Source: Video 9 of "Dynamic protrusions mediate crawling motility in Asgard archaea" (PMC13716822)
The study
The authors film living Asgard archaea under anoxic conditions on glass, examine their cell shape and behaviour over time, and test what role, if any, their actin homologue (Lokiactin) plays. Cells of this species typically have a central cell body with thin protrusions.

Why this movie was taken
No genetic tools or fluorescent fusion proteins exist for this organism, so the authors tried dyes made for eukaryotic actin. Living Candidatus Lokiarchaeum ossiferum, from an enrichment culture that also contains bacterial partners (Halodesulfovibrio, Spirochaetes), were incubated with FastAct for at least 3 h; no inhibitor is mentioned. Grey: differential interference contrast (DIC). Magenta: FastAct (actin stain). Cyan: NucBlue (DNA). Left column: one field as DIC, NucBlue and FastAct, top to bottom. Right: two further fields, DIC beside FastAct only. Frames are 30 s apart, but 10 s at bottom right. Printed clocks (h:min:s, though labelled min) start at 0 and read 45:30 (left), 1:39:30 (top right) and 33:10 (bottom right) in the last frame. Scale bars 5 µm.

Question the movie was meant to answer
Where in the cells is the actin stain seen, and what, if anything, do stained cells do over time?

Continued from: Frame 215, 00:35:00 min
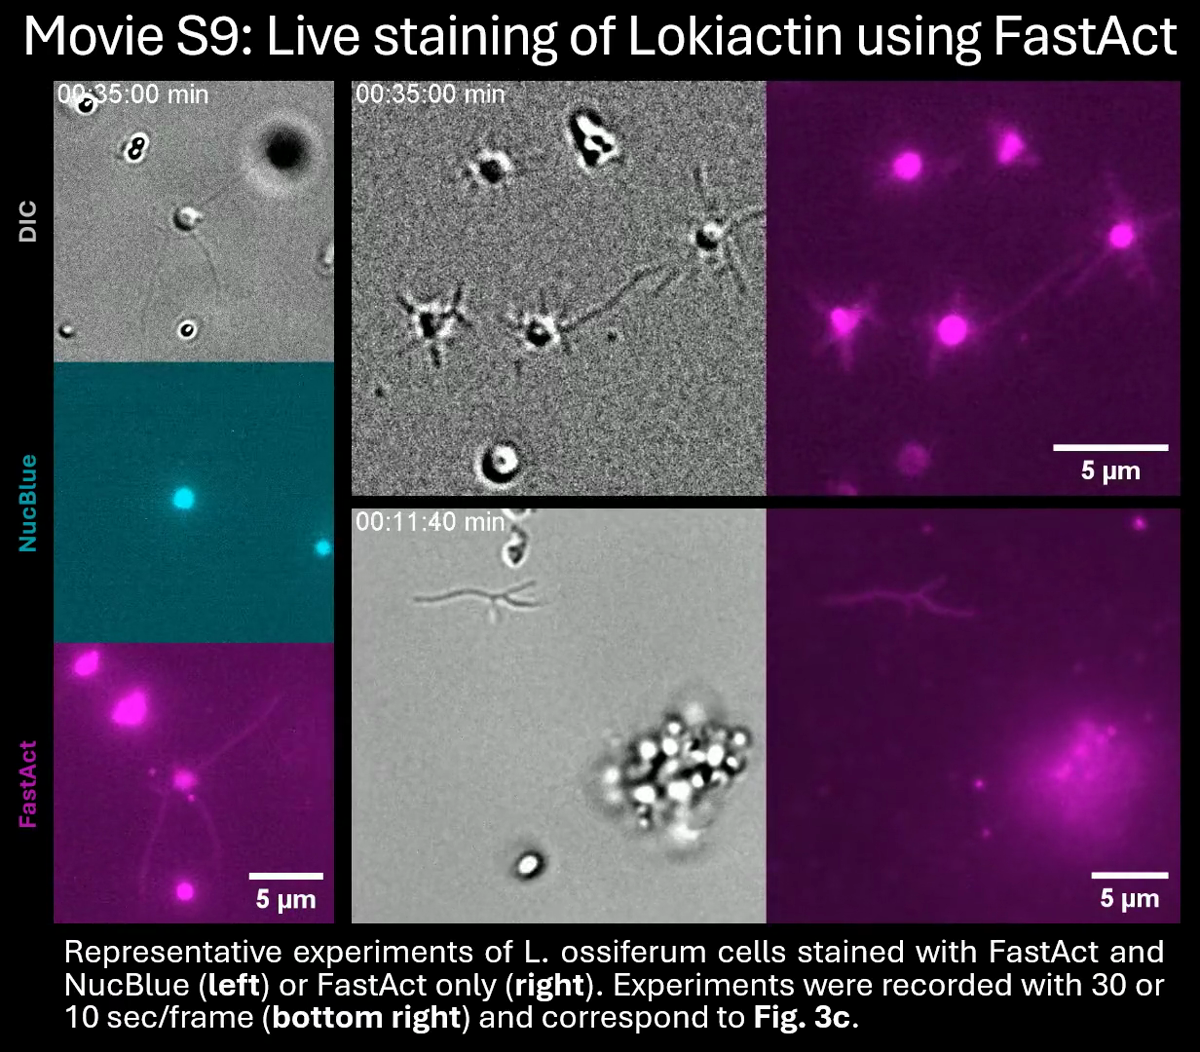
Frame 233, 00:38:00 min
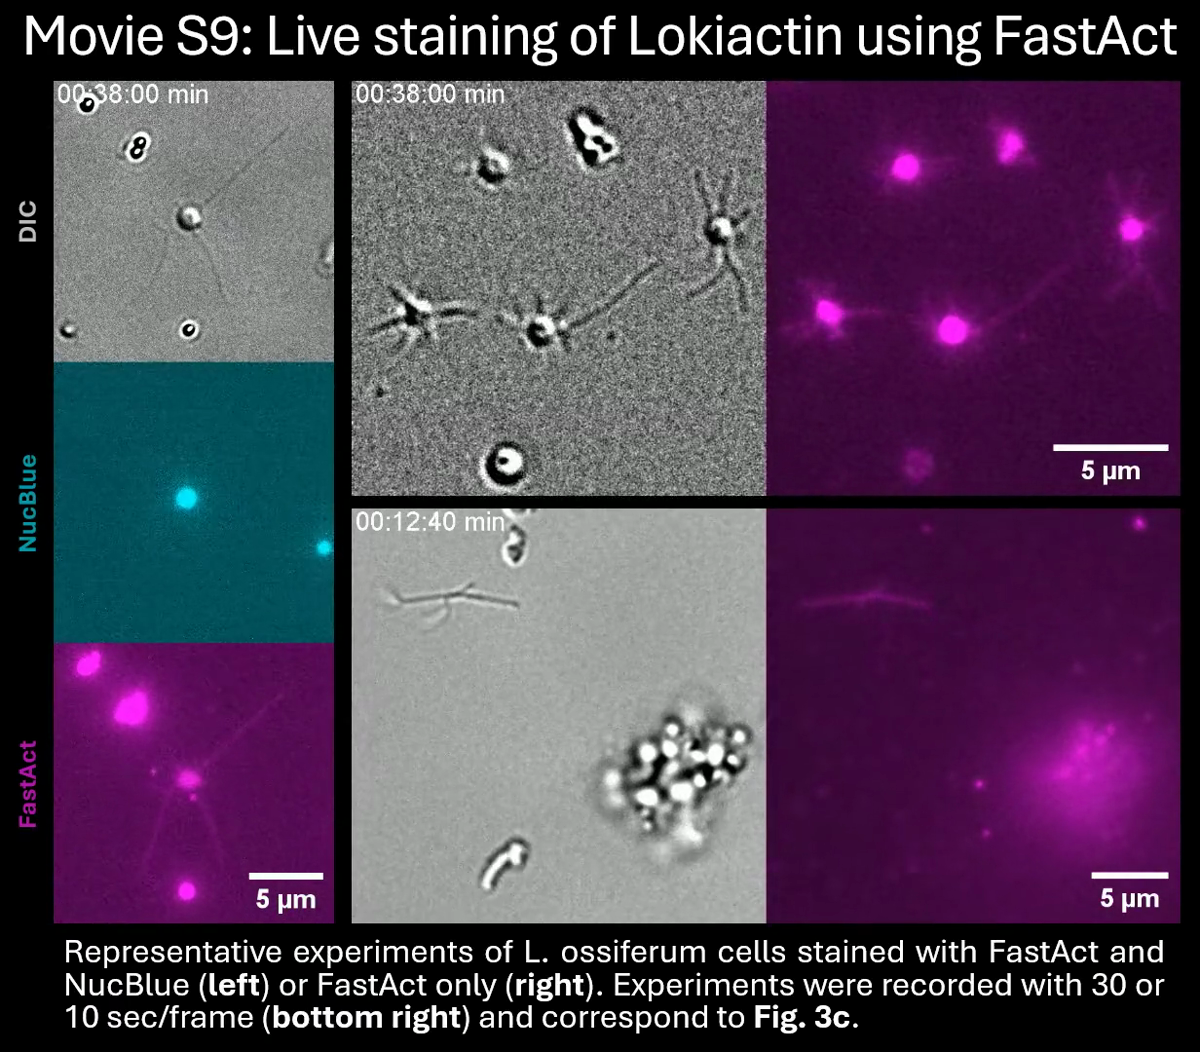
The cell farthest right in the top-right field shifts about 0.5 µm away from the pair, mostly between 37:00 and 37:30, as the FastAct-positive link to its neighbour breaks up and its lower arms bend downward. The neighbour stays put and keeps a straight arm of about 6 µm ending in a gap, so the earlier near-continuous line probably contained arms from both cells. Release of tension could explain the recoil, but the shift may equally have separated the arms. The pair's left cell drifts more gradually, about 0.7 µm outward, even as a stained arm of roughly 2 µm points inward, so that arm is not pulling it closer.

The nearly bodiless cell hooks and straightens again within 40 s, consistent with passive bending. A curved, tumbling rod nearby, probably a bacterial partner, shows no detectable FastAct, so staining is not universal, though motion could dilute its signal.

In the left field, the body and its NucBlue-stained DNA stay anchored while the lower arms straighten.

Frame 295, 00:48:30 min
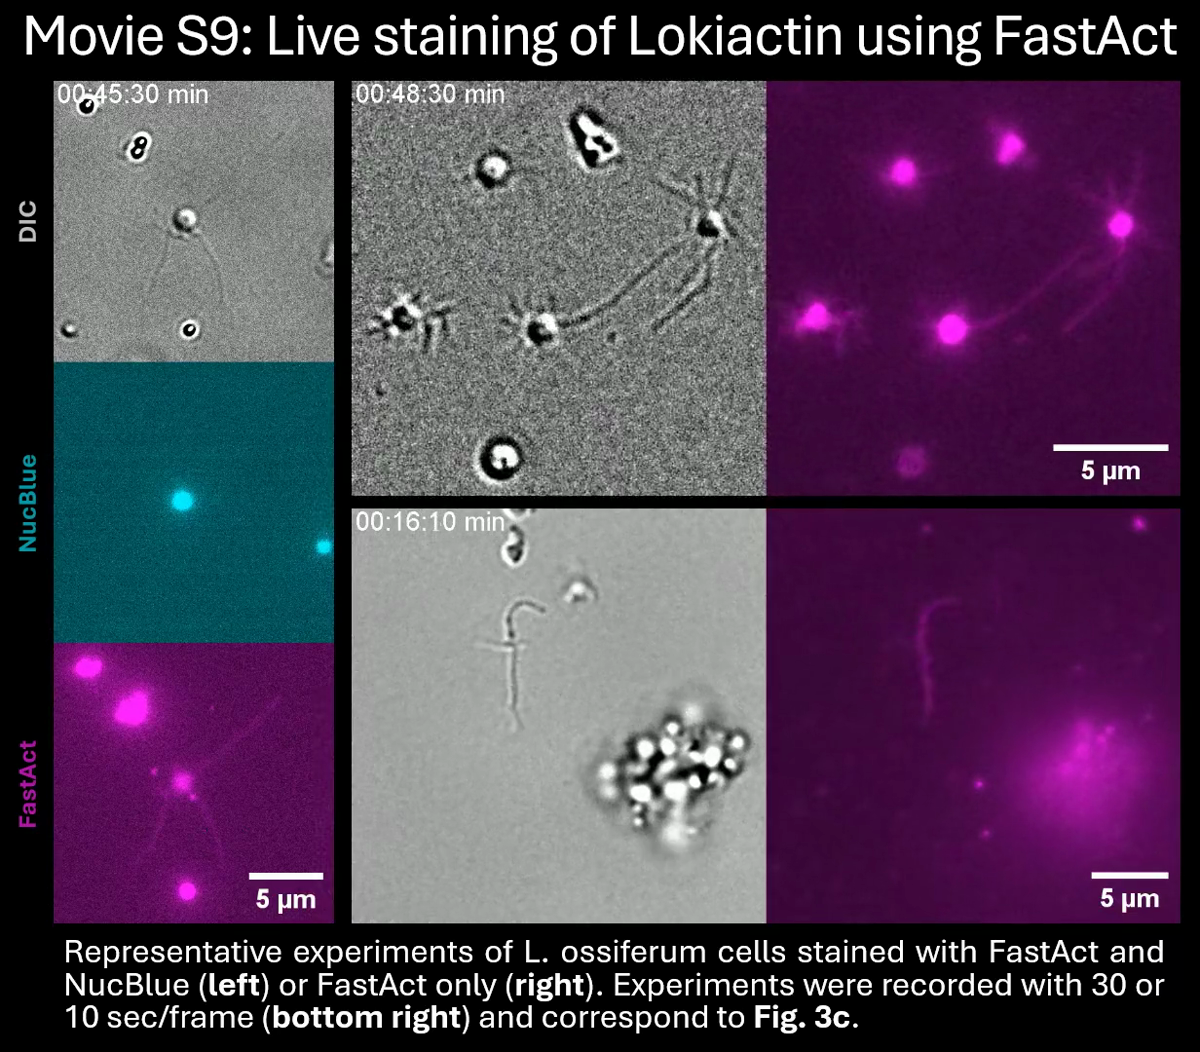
The cell farthest right in the top-right field moves back toward the pair and re-forms a long arm there after its recoil. Two splayed, hooked lower arms collapse into one arm pointing toward the pair between 44:30 and 45:00, and in that same step the body shifts about 0.3 µm toward the pair. Only afterwards does the arm reach full length, from about 3 to nearly 5 µm by 48:30 with FastAct along it, so its lengthening did not draw the body in. Growth supported by Lokiactin is possible, but unbending could reveal some of that length. A second arm now meets the neighbour's long arm in a nearly continuous line, so their link is recurrent; fusion is not shown. Along the neighbour's arm, a DIC-dark bead travels outward from about 1.7 to 3.2 µm between 41:00 and 44:30 and returns to about 2 µm by 48:30, so something is carried along the arm or a swelling moves in it. The pair's left cell moves about 0.5 µm outward.

The nearly bodiless cell folds into angled shapes, turns roughly 90° and ends as a hook, its path still about 10 µm. A smaller FastAct-positive body with arms floats past, tumbling in and out of focus, which shows that passive tumbling occurs here.

In the left field, recording stops at 45:30 with the body and its NucBlue-stained DNA still anchored and FastAct still along the arms.

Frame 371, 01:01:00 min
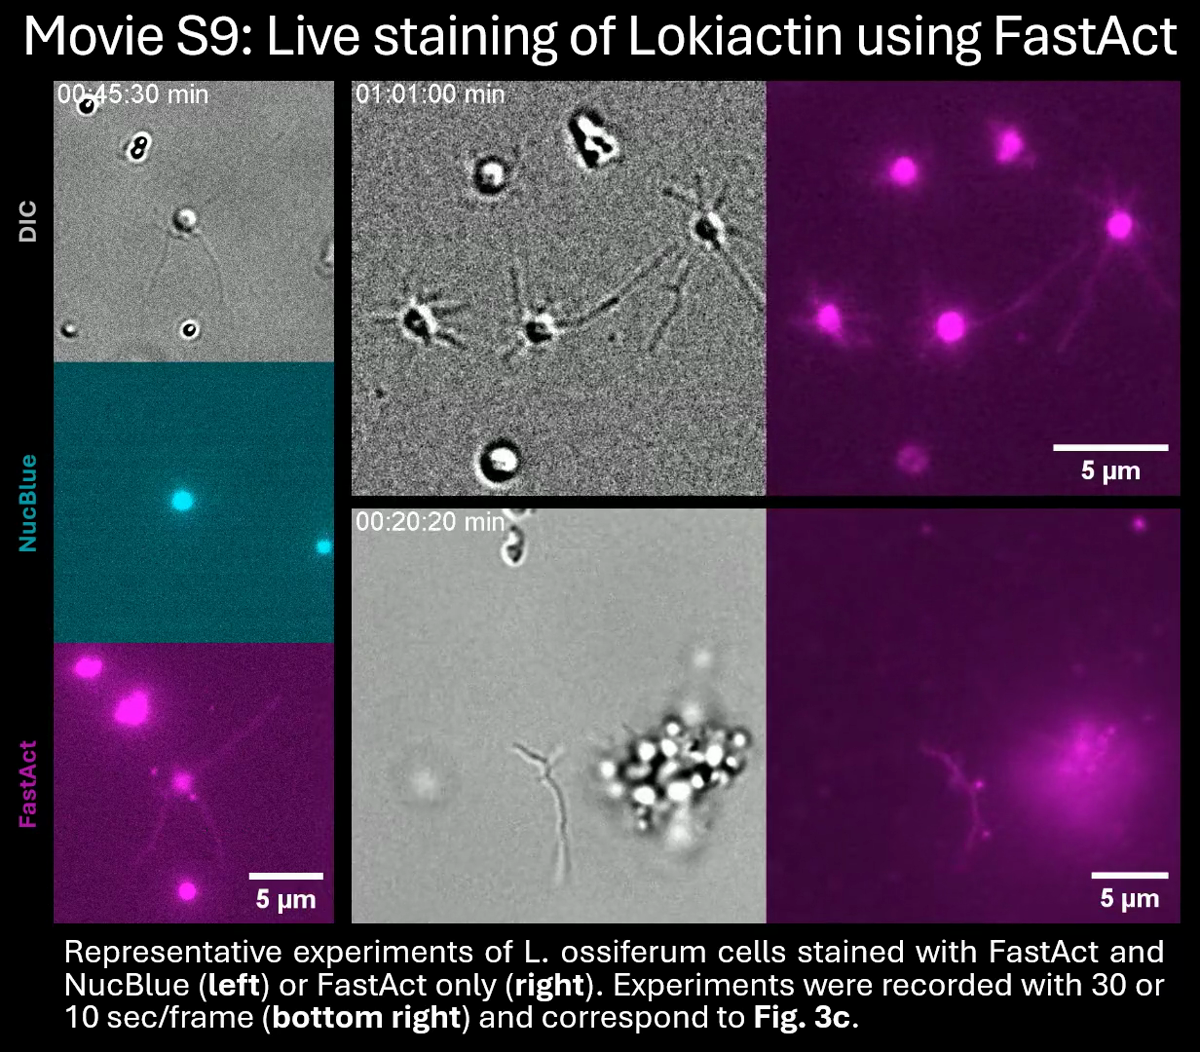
The cell farthest right in the top-right field puts out a FastAct-positive arm on the side away from the pair while its body holds still. Only a short arm shows there until 54:30, but by 56:30 it runs more than 3 µm to the field edge and stays. Lokiactin-supported outgrowth would fit, though swinging into focus could do the same. The near-continuous line to its neighbour now persists throughout, yet the two bodies come no closer, so contact brings no visible pulling in this interval. The DIC-dark bead on that line sits about 1.8 µm from the neighbour's body until about 54:30; from then on a bead sits steadily about 3.5 µm out. Both are visible at 54:30, so a second bead may have replaced the first. It has no obvious FastAct peak; a bulge in the arm is a likely reading, since other work describes bulbous expansions of these protrusions [PMC9834061], though overlapping arms remain possible. The neighbour shows a new upward arm of about 2.7 µm by 1:01:00. The pair's left cell moves inward about 0.5 µm by 50:30, goes further by 58:30, then partly returns.

The nearly bodiless cell repeatedly forks and straightens while moving about 8 µm toward the aggregate's level, probably drifting. Its new FastAct dots coincide with specks already fixed there, so they are not evidence of Lokiactin foci.

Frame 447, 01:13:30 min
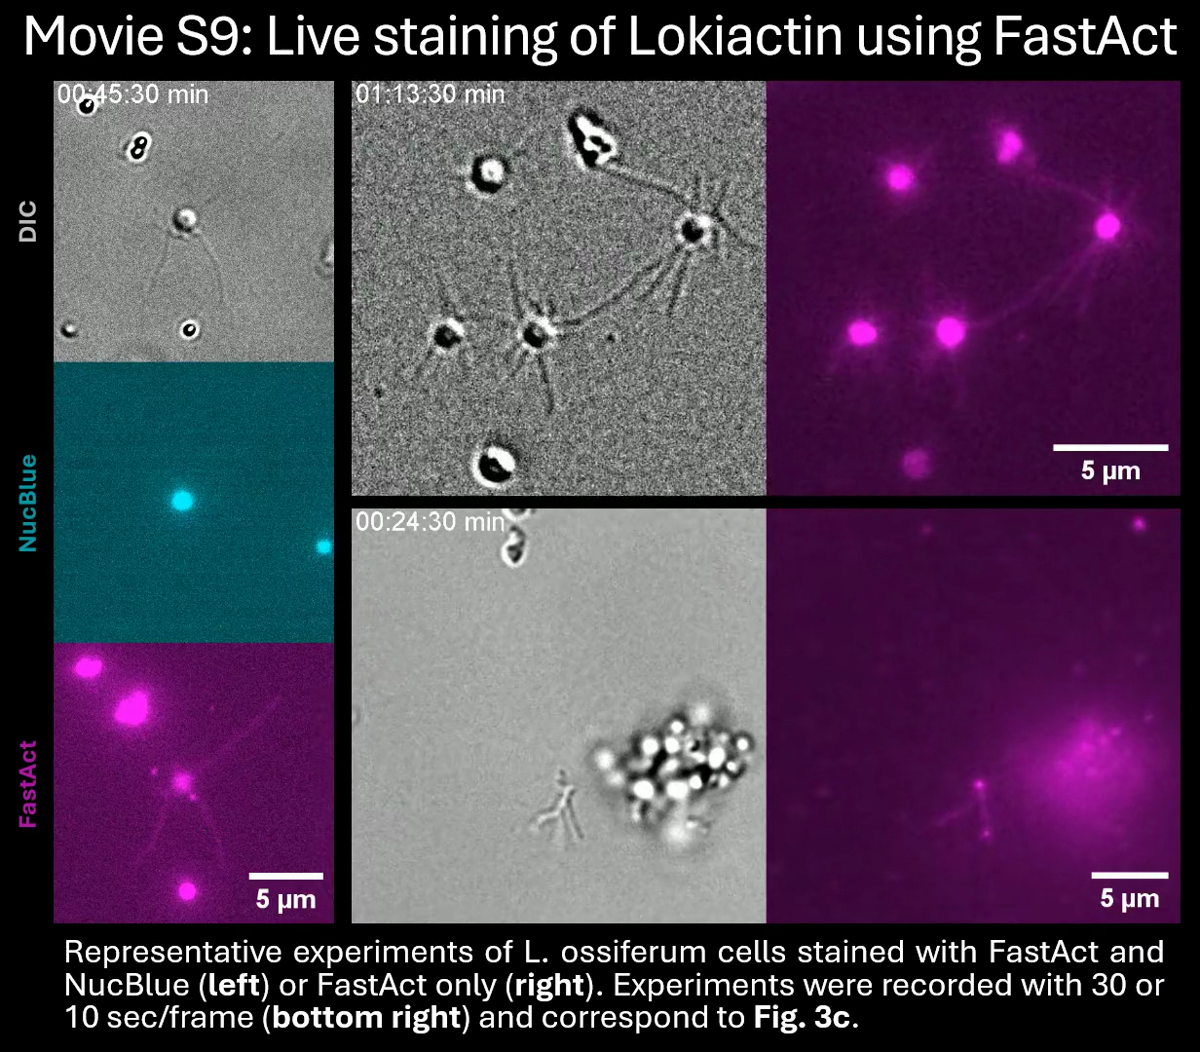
The pair's left cell now makes its largest body movement so far, travelling about 1.5 µm toward its neighbour, mostly after 1:07:00, while the neighbour shifts only about 0.2 µm. Its FastAct-positive body rounds up and its surrounding arms look shorter. Shortening attached arms could haul it in, but detachment followed by elastic recoil would give the same path, and the bodies remain separate.

The cell farthest right swaps anchorage, making the new attachment before losing the old one. An arm on its clump side lengthens from about 1:03:00, and a stained strand of about 4-5 µm spans to the irregular refractile clump by 1:05:00 and persists. The long outward arm is still there at 1:06:30 and gone at 1:07:00. Only then does the body move, about 0.5 µm inward, mostly after 1:09:00. That order fits a shifted balance of arm tension, probably on a Lokiactin scaffold, though drift and refocusing remain possible. The neighbour gains a downward arm of roughly 2.5-3 µm.

The nearly bodiless cell collapses from a long Y through a cross into a fan about 4-5 µm across, again consistent with folding or tilting.

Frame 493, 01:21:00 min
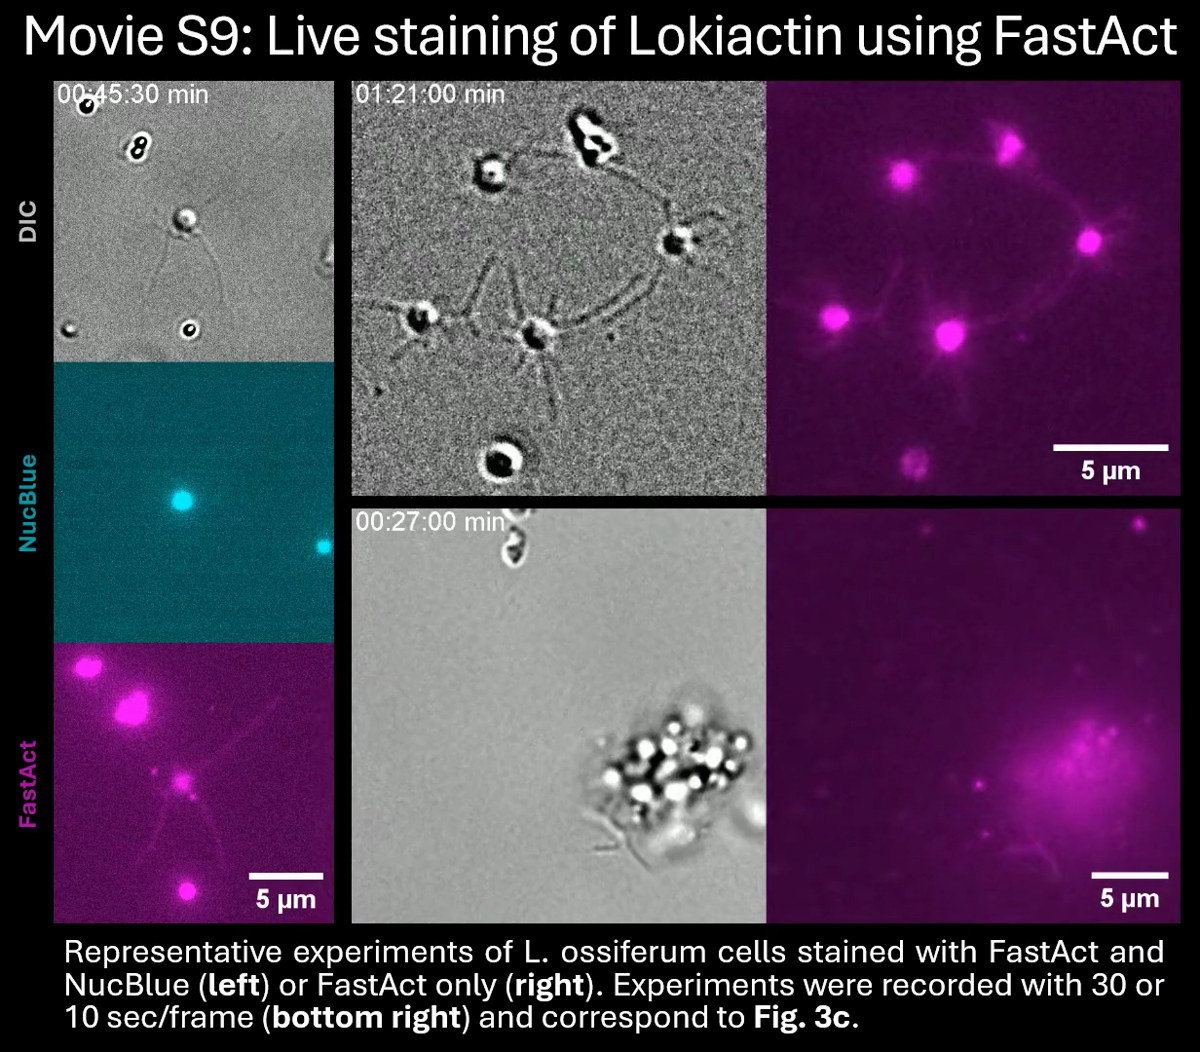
The cell farthest right in the top-right field now moves about 1 µm toward its neighbour, in uneven steps, while the neighbour moves only about 0.2 µm. Its fan of FastAct-positive arms narrows to a few closely aligned strands, and the strand to the refractile clump stays but kinks. Contact is therefore now accompanied by approach, unlike before: shortening arms on a Lokiactin scaffold could haul the body in, though passive recoil would look similar.

The pair's left cell reverses its previous approach, moving about 1.4 µm outward, mostly after 1:19:30. It shows outward arms and a sharply bent stained arm toward its neighbour, suggesting reversible repositioning.

A stained strand becomes distinct between the clump and a compact body by about 1:19:30. That body has carried short stubs, at least one of them stained, since the start, so it is probably an archaeon with short arms rather than an armless particle.

The nearly bodiless cell blurs beside the aggregate, then refocuses below it as a stained fork at 27:00 on its own clock. The FastAct specks stay behind, confirming they are not part of it.

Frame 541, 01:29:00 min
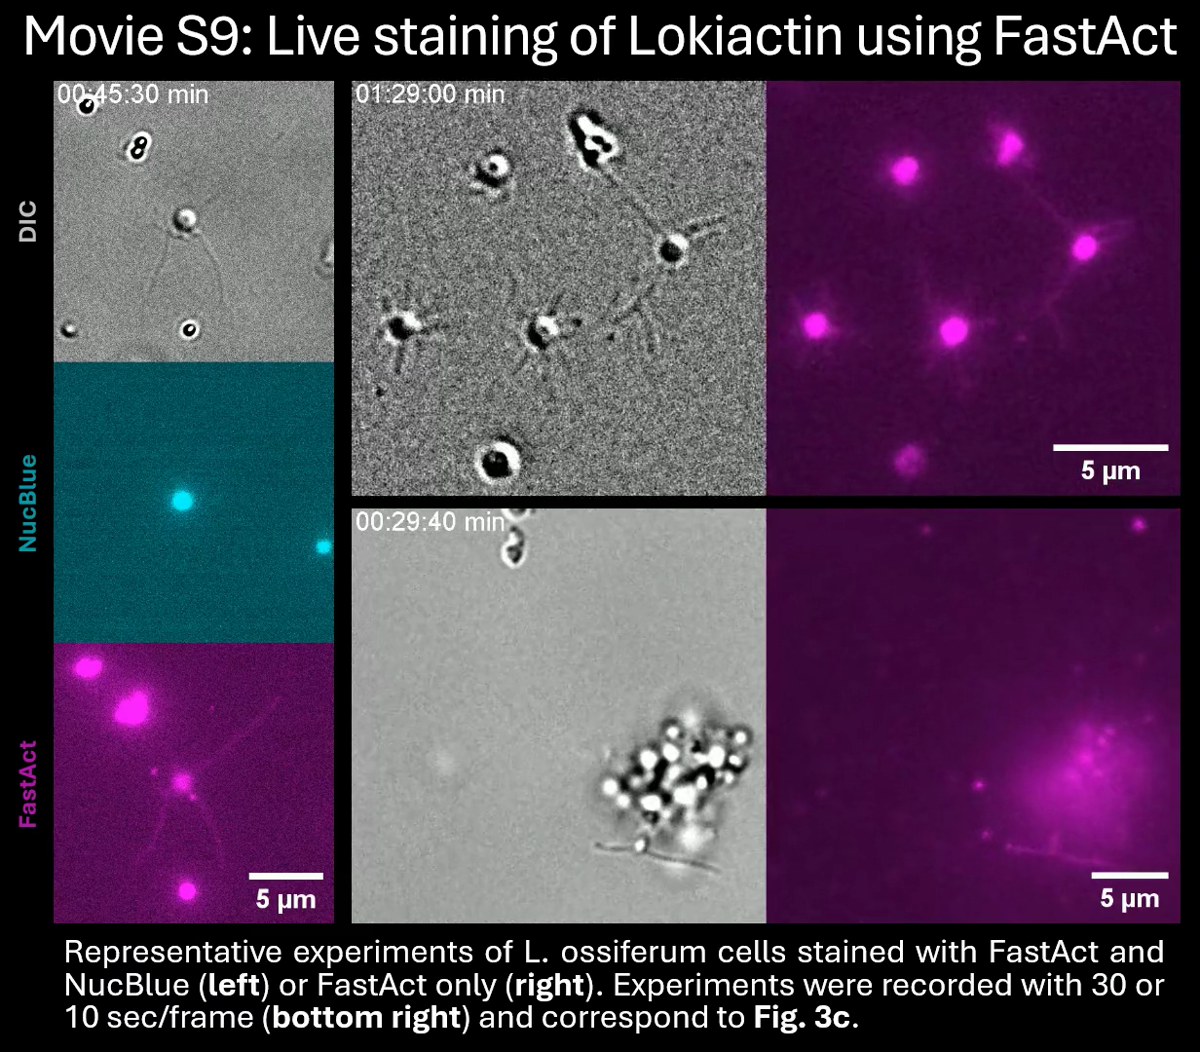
The link between the farthest-right cell and its neighbour in the top-right field now comes apart, and this time neither body recoils. The nearly continuous FastAct-positive line persists until about 1:26:00, then splits by 1:26:30-1:27:00 into a short branched fan on the farthest-right cell and stubby arms on the neighbour, with a gap between. A dense bead on the neighbour's arm moves inward from about 2.3 to 1.6 µm between 1:23:00 and 1:27:30 and stays on the stub, so that arm was probably shortening as the link failed. Both bodies shift only about 0.3 µm, so the contact probably carried little tension, unlike the possible recoil near 37:30. The kinked strand to the clump straightens by 1:28:00, perhaps by taking up slack or shortening.

The pair's left cell loses its bent inward arm by 1:22:30, moves about 1 µm outward by 1:25:00, then stays near there with a star of short arms. Arm release before movement fits elastic recoil or a new pull, possibly on Lokiactin. The clump-to-compact-body strand is no longer distinct.

The nearly bodiless cell alternates between fork and line, ending about 8.5 µm long with FastAct along much of it, again consistent with flexing.

